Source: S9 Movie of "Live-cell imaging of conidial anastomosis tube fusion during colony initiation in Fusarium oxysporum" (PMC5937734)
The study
The authors work out liquid culture conditions in which germinating microconidia of the plant pathogenic fungus Fusarium oxysporum f. sp. lycopersici (strain 4287) form conidial anastomosis tubes (CATs), thin cell protrusions distinct from germ tubes, and use live-cell imaging with fluorescent proteins and dyes to describe how germlings interact through them.

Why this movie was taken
Microconidia of a strain expressing cytoplasmic GFP (green) were mixed with those of its unlabelled wild-type parent, so that the cytoplasm of the two partners can be told apart. A pair is filmed at a late stage of their CAT interaction: GFP strain on the left, wild type on the right. Single panel, overlay of brightfield (grey) and GFP fluorescence (green), confocal microscope. Medium: 1% potato dextrose broth with 25 mM NaNO3, room temperature. Three frames, one per minute, over 2 min; clock printed in the frames. Scale bar 25 µm (printed).

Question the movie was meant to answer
What happens to the distribution of the GFP label in the two germlings over this period, and what does that say about whether their cytoplasms are connected?

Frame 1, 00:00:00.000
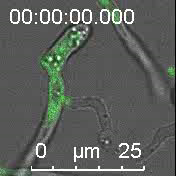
Two *Fusarium oxysporum* germlings are joined, or nearly joined, through a conidial anastomosis tube (CAT). In filamentous fungi generally, such tubes home toward a partner, adhere, remodel the wall at the contact and merge plasma membranes, opening a pore through which cytoplasm and organelles can pass and making the young colony one shared network. Here one partner makes soluble GFP and the other makes none, so GFP inside the wild type would report a continuous cytoplasm, which touching walls alone cannot provide.

The GFP germling fills its cytoplasm with label around dark, GFP-excluding compartments, probably vacuoles, and bright refractile bodies that may be lipid droplets. The label fades farther down the same hypha, where the hypha also blurs out of the focal plane; a septum there cannot be excluded. From its flank, GFP extends about 2 µm into the connection, nearly as bright as in the donor, and then drops away; the remaining roughly 18 µm of bent wild-type tube and conidium is at background.

That short labelled stub is probably the donor's own side of the bridge, a small rounded outgrowth meeting the wild-type tube; in *Verticillium dahliae*, a CAT can fuse to an induced "peg" on its partner (PMC8139932). It could also be the first GFP crossing a new pore, but free GFP would cover 2 µm within about a second, so catching it there would take luck. GFP should spread along the whole tube within tens of seconds to a minute or so, so a wide, long-open pore is unlikely. The cells are in intimate contact, but cytoplasmic continuity is not yet shown.

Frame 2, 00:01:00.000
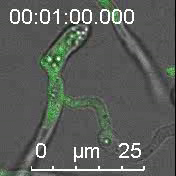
The two cytoplasms are now continuous: within this minute, GFP has passed from the labelled germling through the CAT, around the bend and into the near part of the rounded wild-type conidium, about 15 µm away. A wild-type cell cannot make GFP, so a pore must have opened through both walls and membranes, either during this interval or just before it. The nearby unlabelled hypha stays dark, which argues against GFP leaking into the medium or a general rise in signal.

The recipient remains dimmer than the donor, with the tube at a little over half the donor's level on average. The original stub is unchanged and the signal falls beyond it, as expected if GFP is still equilibrating through a narrow pore. The donor dims by roughly a tenth, most beside the junction, as dilution into a new volume would predict; this is tentative because one of three other labelled cells, at the field's edge, also looks dimmer. Diffusion could cover this distance in the time available. The dark granule in the wild-type tube has barely moved, the tube keeps its width and neither cell has collapsed, so strong bulk flow is not needed. A brief pulse could have been missed: in *Verticillium dahliae*, fusion starts with a sudden rapid transfer followed by slower mixing (PMC8139932).

GFP still stops at the same place in the donor hypha, but the hypha leaves focus there, so this does not show a closed septum.

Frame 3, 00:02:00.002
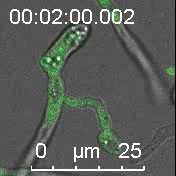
The wild-type germling has kept taking in GFP, and the pair now approaches a common cytoplasmic concentration. Total label in the recipient has risen about 1.7-fold in this minute. The CAT and bent tube average around 85% of the donor's level, and the strongest gain is in the conidium at the tube's far end. The brightness no longer falls steadily away from the junction, so GFP has largely evened out along the tube. The conidium's tube-facing half is now bright, while its distal half carries GFP for the first time, unevenly and at about a third of that level. A vacuole that excludes cytosolic GFP, or a part lying out of focus, could explain the weaker signal; the spore's outline is also clearer now, so a slight focus change may contribute.

Continued filling means the pore stayed open for at least part of this minute. Such gradual filling suits diffusion through a restrictive pore, and the tube's dark granule again hardly moves, by less than half a micrometre. The donor dims only a few per cent more, so the recipient's gain is much clearer than any donor loss. The neighbouring hypha stays unlabelled, so no spread outside the fused pair is visible. GFP still stops where the donor's hypha leaves focus, which leaves exchange farther along it unknown. The movie shows GFP transfer, not whether nuclei or other organelles cross.

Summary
Fungal germlings can join into one shared network when a conidial anastomosis tube (CAT) meets a partner and the walls and membranes at the contact open into a pore. Here GFP acts as a cytoplasmic tracer, because only one partner makes it. At 0:00 the donor germling is labelled and a stub of GFP about 2 µm long enters the connection, while the rest of the wild-type tube and conidium is at background. By 1:00 GFP has passed along the bent tube, about 15 µm, into the near part of the wild-type conidium, with the tube at a little over half the donor's level. By 2:00 the tube averages around 85% of that level, the conidium's tube-facing half is bright and its distal half is weakly and unevenly labelled. Diffusion through a restrictive pore would probably suffice, since the tube's dark granule hardly moves, although one-minute sampling could miss a brief flow. The donor dims by roughly 15%, mostly in the first minute and beside the junction, as dilution would predict, but another labelled cell at the field's edge dims too, so this is tentative. Its GFP stops at the same place in the hypha throughout, where the hypha leaves focus.

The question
GFP goes from being confined to the donor and a short stub (0:00) to filling much of the wild-type germling (1:00), then rises further toward the donor's level (2:00). Because the wild type cannot make GFP, the two cytoplasms must be connected. The nearby unlabelled hypha stays dark, which argues against leakage into the medium. The movie answers this clearly: 0:00 against 1:00 shows the transfer, and 2:00 shows it continuing. The pore probably opened in the first minute, but a narrow opening just before 0:00 is not excluded. The movie does not show movement of wild-type cytoplasm into the donor, nuclear exchange, or full equilibration.

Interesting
1. The stub keeps almost the same GFP level throughout, while the tube beyond it goes from background to nearly the same level. The stub is probably a donor outgrowth, with the pore forming where it meets the wild-type tube; *Verticillium dahliae* CATs can fuse to an induced peg (PMC8139932). I am moderately sure. Test by filming earlier with a membrane dye to see which cell grows the stub and where the membranes merge.

2. The recipient fills over more than a minute, slower than free diffusion through a fully open tube would suggest. The pore may start narrow and widen, or have opened late in the first minute; in *V. dahliae* a rapid burst is followed by slower mixing, and septa in the tube can restrict flow (PMC8139932). Confidence is low with three frames. Test with imaging every second and a membrane dye, fitting the filling curve, and with tracers of different sizes.

3. The conidium's distal half reaches only about a third of the tube-facing half's level, perhaps because of a large vacuole. An older, vacuolated spore might gain fresh cytoplasm or nutrients through fusion. The vacuole is possible, but poor focus could look similar; the benefit is speculation. Test with a vacuolar dye, z-stacks and by comparing growth of fused and unfused germlings under starvation.

